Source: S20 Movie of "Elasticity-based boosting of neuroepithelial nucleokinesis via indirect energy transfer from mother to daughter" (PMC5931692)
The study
The authors examine how neural progenitor cells in the embryonic mouse cerebral wall move their nuclei towards and away from the apical surface during the cell cycle, and whether mechanical properties of the tissue near that surface play a part. They use live imaging, mechanical experiments and simulations.

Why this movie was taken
It documents a compression method. A piece of cerebral wall from an embryonic day 13 H2B-mCherry transgenic mouse (nuclei and chromosomes labelled, shown in grey) was embedded in collagen gel, apical side down, in a pre-stretched silicone chamber. Relaxing the chamber applies compression along one axis. The view is a single panel, en face, a confocal horizontal section 5 µm from the apical surface. Labels read "before compression" and "after compression"; the printed clock runs from -77.5 to 77.5 min, with frames 5 min apart. Time zero presumably marks the compression. The direction of the compression axis in this view and the scale are not stated for the movie.

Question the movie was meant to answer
How do the nuclei in this plane compare before and after the chamber is relaxed?

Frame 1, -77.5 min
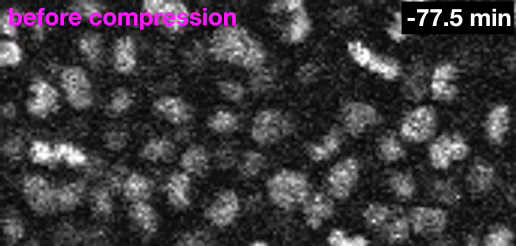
The tissue is a pseudostratified neuroepithelium, in which each neural progenitor keeps a thin process attached to the apical surface while its nucleus travels with the cell cycle. Nuclei generally descend during G2, cells round up and divide at the apical surface, and daughter nuclei leave basally in G1, with S phase usually deeper. Actomyosin and microtubule motors can drive these movements, but crowding may also matter: cells packed beneath the surface could store elastic stress that helps push nuclei away. Squeezing the wall along one axis tests how the apical zone responds to added lateral load.

Before compression, this plane, 5 µm from the surface, already holds progenitors at different cycle stages. Most nuclei are rounded or oval with granular H2B-mCherry, consistent with interphase, and their long axes share no obvious direction. Two strongly bright, compact bars are probably metaphase plates seen edge-on, which would put their spindles roughly parallel to the surface. The gaps between nuclei are not empty: they probably contain unlabelled cytoplasm, including apical processes of cells whose nuclei lie deeper, and the rounded bodies of mitotic cells. Small, dim profiles are probably nuclei only partly within the section, so one frame cannot show which are arriving or leaving.

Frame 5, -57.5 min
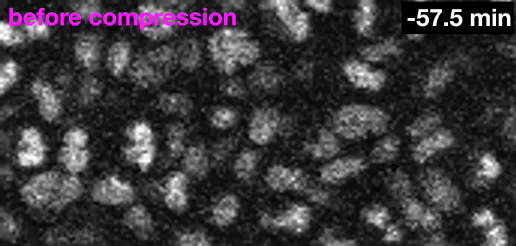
Before any load is applied, the apical zone is actively producing daughters, and two progenitors complete chromosome segregation here. This confirms that the two bright bars were metaphase plates. The left plate turns by about 90° within 5 min, consistent with the spindle rotation described in these progenitors. It broadens, then splits into two parallel chromosome sets by -62.5 min. The other cell has already separated its sets by -72.5 min. Because both pairs separate within this section, their spindles must lie largely parallel to the surface.

By -57.5 min the left daughters' chromatin is rounder and less compact, as expected of telophase and nuclear reassembly. One sister of the other pair is much dimmer, perhaps because it is decondensing or partly out of plane. A third compact body has appeared beside the left pair, but its mitotic stage is unclear.

Elsewhere, interphase nuclei brighten, fade and change outline, including one above the left plate that fades within 5 min. This probably reflects baseline nuclear traffic through the plane, though one section cannot give its apical or basal direction.

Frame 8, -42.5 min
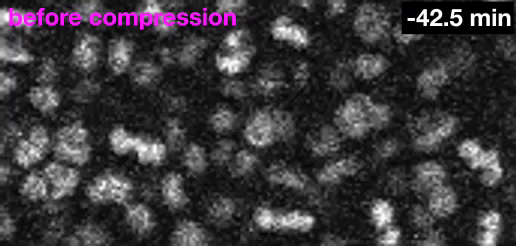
Still unloaded, the apical zone is refilling with mitoses while the last daughters re-enter interphase. The left sister nuclei swell and become granular between -57.5 and -42.5 min, as their chromatin decondenses and their envelopes probably re-form and import protein. They remain side by side in this plane about 20 min after segregation, so departure from the surface is not immediate. The bright survivor of the other dividing pair also dims and rounds.

The compact body beside the left pair can now be staged: it resolves into a bar by -52.5 min, consistent with metaphase. The bar swings back and forth, most sharply after -47.5 min, presumably as cortical motors pull on astral microtubules. Similar bars form at the bottom centre and on the right; none splits here. In the upper centre, a broad interphase-like nucleus collapses into bright clumps, indicating mitotic entry, probably prophase to prometaphase. These asynchronous divisions form the baseline for judging compression.

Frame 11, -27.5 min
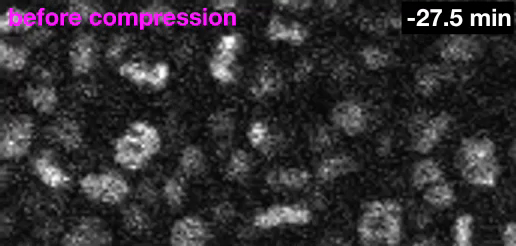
The unloaded apical zone now passes through a burst of chromosome segregation. The clearest case is the progenitor at the bottom right: its plate opens into a hollow ring by -32.5 min and becomes two well-separated parallel bars by -27.5 min, so its spindle lies largely in the plane. The left progenitor, whose bar swung by about 90° by -32.5 min, and the one beside that dividing cell show similar hollow outlines at -27.5 min. They are probably in early anaphase, though plates tilting face-on could look alike.

Timing varies between cells, as the bottom-centre plate stays intact throughout, perhaps awaiting spindle-checkpoint release. The condensing upper-centre nucleus has formed a bar, consistent with metaphase, and new compact chromatin appears at the upper left and lower left.

Meanwhile the earlier daughters on the left fade. Basal departure in G1 is plausible, but interphase nuclei dim broadly, so bleaching or focus drift may contribute.

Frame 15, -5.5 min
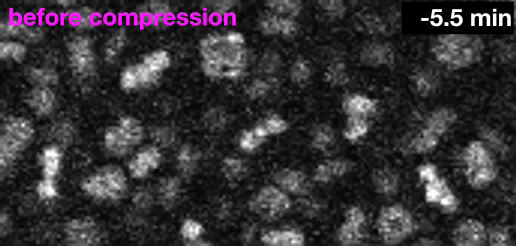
Still unloaded, the apical zone completes its burst of chromosome segregation while new cells enter mitosis. The hollow outlines in the left progenitor and in the cell at the bottom right become paired parallel bars by -22.5 min, confirming early anaphase rather than tilted plates. A broad figure at the right edge and the bottom-centre plate split in the same 5 min, as expected of an abrupt loss of sister cohesion once the checkpoint is satisfied.

The daughter sets then swell and turn granular over about 15 min, consistent with decondensation and nuclear reassembly. Both left sisters remain in this plane, so again departure does not closely follow segregation.

The upper-left bar turns back and forth without splitting, while its upper-centre neighbour broadens into a hollow square at -5.5 min, probably entering anaphase. Compact chromatin at the centre and right becomes bars, probably new metaphase plates. Mitosis is therefore ongoing just before loading, so later divisions alone cannot be credited to compression.

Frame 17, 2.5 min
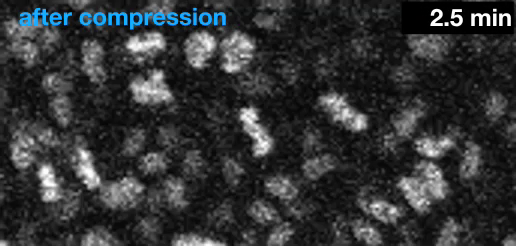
Compression has arrived, and the apical zone shortens along the long axis of the view: recognisable nuclei near both ends shift inward, closing their spacing by about 10%, and fresh nuclei enter at the right edge. This identifies the probable compression axis. The tissue also spreads by roughly 5-7% across that axis, as expected when a soft, nearly incompressible tissue is squeezed. This plane therefore loses only about 5% of its area, and most matched nuclei are displaced within it rather than expelled.

Division continues through the load. Before it, the upper-centre progenitor's hollow chromatin had already resolved into two bars, confirming anaphase, and its upper-left neighbour had split too. Afterwards, the upper-centre sisters, aligned with compression, become rounded and lie about a fifth closer together, whereas the upper-left sisters, aligned across it, move much farther apart. Both changes exceed the tissue strain, so telophase swelling and spindle elongation probably account for much of them. The left plate is now two parallel sets, and the bottom-right plate broadens, probably entering anaphase, so squeezing does not immediately block segregation.

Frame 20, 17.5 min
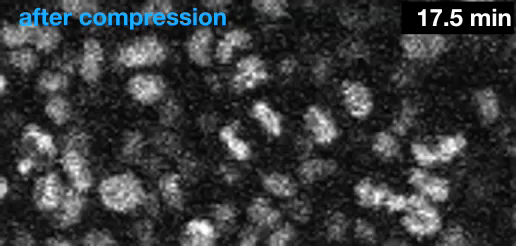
Under sustained load the progenitors carry on through mitosis, and cells that entered compression in metaphase now segregate their chromosomes. The cell right of centre broadens by 7.5 min, splits into two bars by 12.5 min along roughly the compression axis, and its sisters are rounding by 17.5 min. The central plate stays whole until 12.5 min, then splits obliquely. The bottom-right plate and left pair complete segregation, confirming their earlier staging. Checkpoint release, cohesin cleavage and spindle forces therefore still work, at a pace similar to baseline.

The upper-left sisters decondense and move closer together again, so their earlier separation was not a lasting effect of load. Both upper pairs remain in this plane.

Mitotic supply also continues: chromatin clumps in a left nucleus, probably prometaphase, and a granular nucleus appears beneath the upper-centre daughters, perhaps arriving from deeper. Landmark nuclei barely rebound, suggesting the strain is held, yet no mass basal exit from this section is evident.

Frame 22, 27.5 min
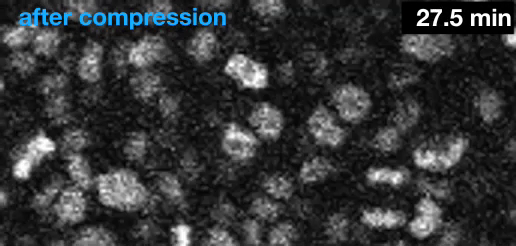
Under maintained load, the apical zone still moves cells through mitosis while daughters start leaving this plane, typically one sister before the other. Three pairs begin to part. One upper-centre sister is faint by 22.5 min and gone by 27.5 min, 25-30 min after segregation. The upper bottom-right sister has faded by 27.5 min, about 20 min after its bars appeared, and the outer left sister has shrunk at 25 min. In each case the twin stays. Sequential basal departure fits, as reported for mouse progenitor sisters (PMC4309187), but the one pair followed fully before compression left at about 30 min, so these few cells cannot establish a load effect.

On the right, a progenitor's chromatin forms a broad block by 22.5 min and two parallel bars by 27.5 min, separating roughly across the compression axis. The bottom-edge figure probably segregates along it, so load has not forced one division direction here. The left prometaphase clumps congress into a bar. The granular nucleus beneath the upper-centre daughters condenses into a bright, hollow figure, probably prometaphase, supporting its being a G2 nucleus come to divide. The central sisters, and those right of centre, round and draw closer as their chromatin decondenses.

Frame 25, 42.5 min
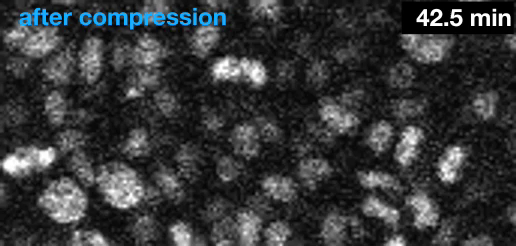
The loaded apical zone keeps turning over, with G2-like nuclei enlarging in the plane, plates segregating and older daughters leaving one at a time. The right-hand progenitor swings its plate upright, then opens it into a broad, hollow figure by 37.5 min and two separate parallel bars by 42.5 min. Its sisters separate mainly along the probable compression axis, against the load, so anaphase forces overcome any added resistance. The neighbouring pair below it, split across that axis, dims and tilts as telophase begins.

Other cells wait: the left plate rotates to lie along the compression axis without splitting, and the hollow upper-centre figure resolves into a bar, supporting progression from prometaphase to metaphase.

At the lower left, where one left daughter has just faded, a small profile grows into a large, bright, granular nucleus beside a similar one, probably a G2 nucleus descending into the vacated space. One central sister nearly vanishes by 42.5 min, 25 min after segregation, while its twin stays distinct. Right of centre, the upper sister fades at 30 min and its twin remains. Sequential basal departure in G1 is plausible, but the timing overlaps the single complete baseline pair, at about 30 min.

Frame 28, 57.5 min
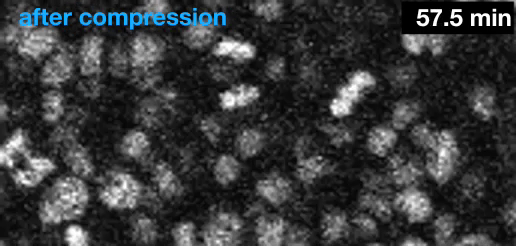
A progenitor has now gone from mitotic entry to chromosome segregation entirely under load. The upper-centre nucleus that condensed after compression keeps its plate until 47.5 min, opens into a hollow square by 52.5 min and forms two well-separated bars by 57.5 min. About 30 min from hollow figure to anaphase suggests that load does not block spindle assembly or checkpoint release. Its sisters separate across the probable compression axis, unlike the right-hand pair.

The left plate stays whole until 52.5 min, then becomes a splayed, hollow figure, probably early anaphase, though tilting could contribute. Right of centre, new condensed chromatin appears beside an older daughter and forms an oblique bar by 57.5 min, probably metaphase, as that neighbour fades about 45 min after its own segregation. Displacement by the rounding cell would fit, but ordinary G1 departure is equally plausible.

The right-hand sisters swell and touch by 52.5 min as they decondense. One is already faint by 57.5 min, only 15 min after segregation, the earliest fading seen here, while its twin stays bright. In the pair below, the upper sister is lost by about 30 min and the lower one only dims. The lower-left G2-like nuclei remain without forming plates.

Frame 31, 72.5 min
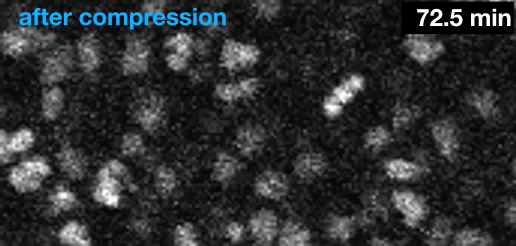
Under sustained load, the apical zone still takes new cells into mitosis while others segregate. The two lower-left nuclei support their G2 reading: the right one breaks into bright clumps by 62.5 min and becomes an elongated, clumpy figure, probably prometaphase. Its neighbour shrinks to a small bright patch, either by condensing too or by partly leaving the plane. A clumped figure also appears beside the upper-centre daughters by 67.5 min, probably another cell entering mitosis.

The left plate's hollow figure becomes two separate chromosome sets by 62.5 min, confirming anaphase, and both swell within 5-10 min as they decondense. The upper-centre sisters also swell and close their gap. The lower one dims at 72.5 min, but the whole field is dimmer then, so departure cannot be inferred. One right-hand sister is gone by 62.5 min, 20 min after segregation, sooner than the one complete baseline pair at about 30 min. Its twin narrows but stays to 72.5 min, so again the sisters leave one at a time.

Right of centre, the plate swings flatter and back without splitting, consistent with continuing spindle rotation in metaphase.

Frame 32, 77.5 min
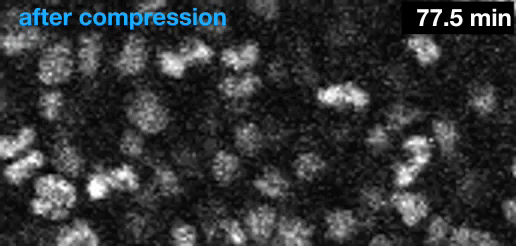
The loaded apical zone ends the recording still recruiting and progressing mitoses. At the lower left, the small patch becomes a large, clumpy nucleus, probably prophase, so its shrinkage more likely reflected partial loss from the plane than condensation. Its prometaphase neighbour swings toward the compression axis but stays two-lobed, suggesting incomplete chromosome congression. The clumpy upper-centre figure elongates obliquely, and a compact body on the right becomes an irregular bright column, probably another cell in prometaphase.

The right-of-centre plate turns by about 50° without splitting. The left sisters move closer and look like flat bars, perhaps because telophase nuclei tilted edge-on. Both upper-centre sisters are distinct in this brighter frame, 20 min after segregation. A granular nucleus to their lower left enlarges, perhaps arriving from deeper, though a small focus shift could contribute.

Overall, compression brings nuclei about 10% closer along one axis and spreads them slightly across it, without visibly stopping division or emptying this plane. Daughters still leave, usually one before its sister. One section cannot show whether compression changes migration speed or crowding deeper in the wall.

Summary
Neural progenitors share a pseudostratified wall: nuclei generally descend in G2, divide at the apical surface, and leave basally in G1. In this section, 5 µm from that surface, mitosis never stopped. Before loading, two cells had segregated their chromosomes by -57.5 min, and several more did so between -32.5 and -2.5 min. Their daughters decondensed and often stayed in the plane for 20 min or longer.

By 2.5 min, the tissue had shortened by about 10% along one axis and spread by roughly 5-7% across it. This strain had not measurably relaxed by 57.5 min. Cells already in metaphase segregated by 12.5-17.5 min. The upper-centre progenitor entered mitosis under load, showed a hollow prometaphase figure at 27.5 min and separated its chromosomes by 57.5 min. G2-like nuclei enlarged at the lower left by 42.5 min, and both were probably in early mitosis by 77.5 min. In seven pairs followed under load, one sister faded about 20-30 min after segregation while the other usually stayed longer, consistent with staggered basal departure.

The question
The movie answers this partly. The clearest comparison is between the last unloaded frame and 2.5 min: mostly the same nuclei remain, packed about 10% closer along the probable compression axis and spread slightly across it, so the plane loses only about 5% of its area. There is no mass expulsion. The average shape of the nuclei does not change clearly, so the space between them probably absorbs much of the strain. Frames at 17.5, 42.5 and 77.5 min show continued mitosis and nuclear turnover, so later differences in position mix strain with normal traffic.

Faster basal departure is not established here. The earliest loss, 20 min after segregation, came under load, but only one unloaded pair could be followed to loss before compression, at about 30 min. In single example clips from the same study, the first and second sisters left at about 30 and 50 min without compression, and at about 20 and 30 min with it. That direction fits, but a single section without its own uncompressed control cannot test it or show crowding at other depths.

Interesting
1. Metaphase plates swing repeatedly, both before load (-47.5 to -32.5 min) and under it (67.5-77.5 min). Cortical motors probably keep turning the spindle until anaphase. The swings are clear, the mechanism is not. Test: image spindle poles and cell outlines while inhibiting dynein or LGN.

2. Under load, sisters separated both along the compression axis (right-hand pair, 42.5 min) and across it (upper-centre pair, 57.5 min). This strain may be too small to orient spindles, or internal cues may dominate. Confidence is low with few divisions. Test: measure many spindle angles and cell shapes at graded strains.

3. Sisters part company in the plane. Around 27.5 min one upper-centre sister vanished while its twin stayed, and the bottom-right, central and right-hand pairs did the same. In mouse cortex, sisters usually leave one after the other, and the daughter inheriting the basal process moves faster (PMC4309187), which could explain this. Confidence is moderate for staggered departure and low for the cause, because processes are unlabelled. Test: track sisters in 3D with membrane and fate reporters, with and without load.

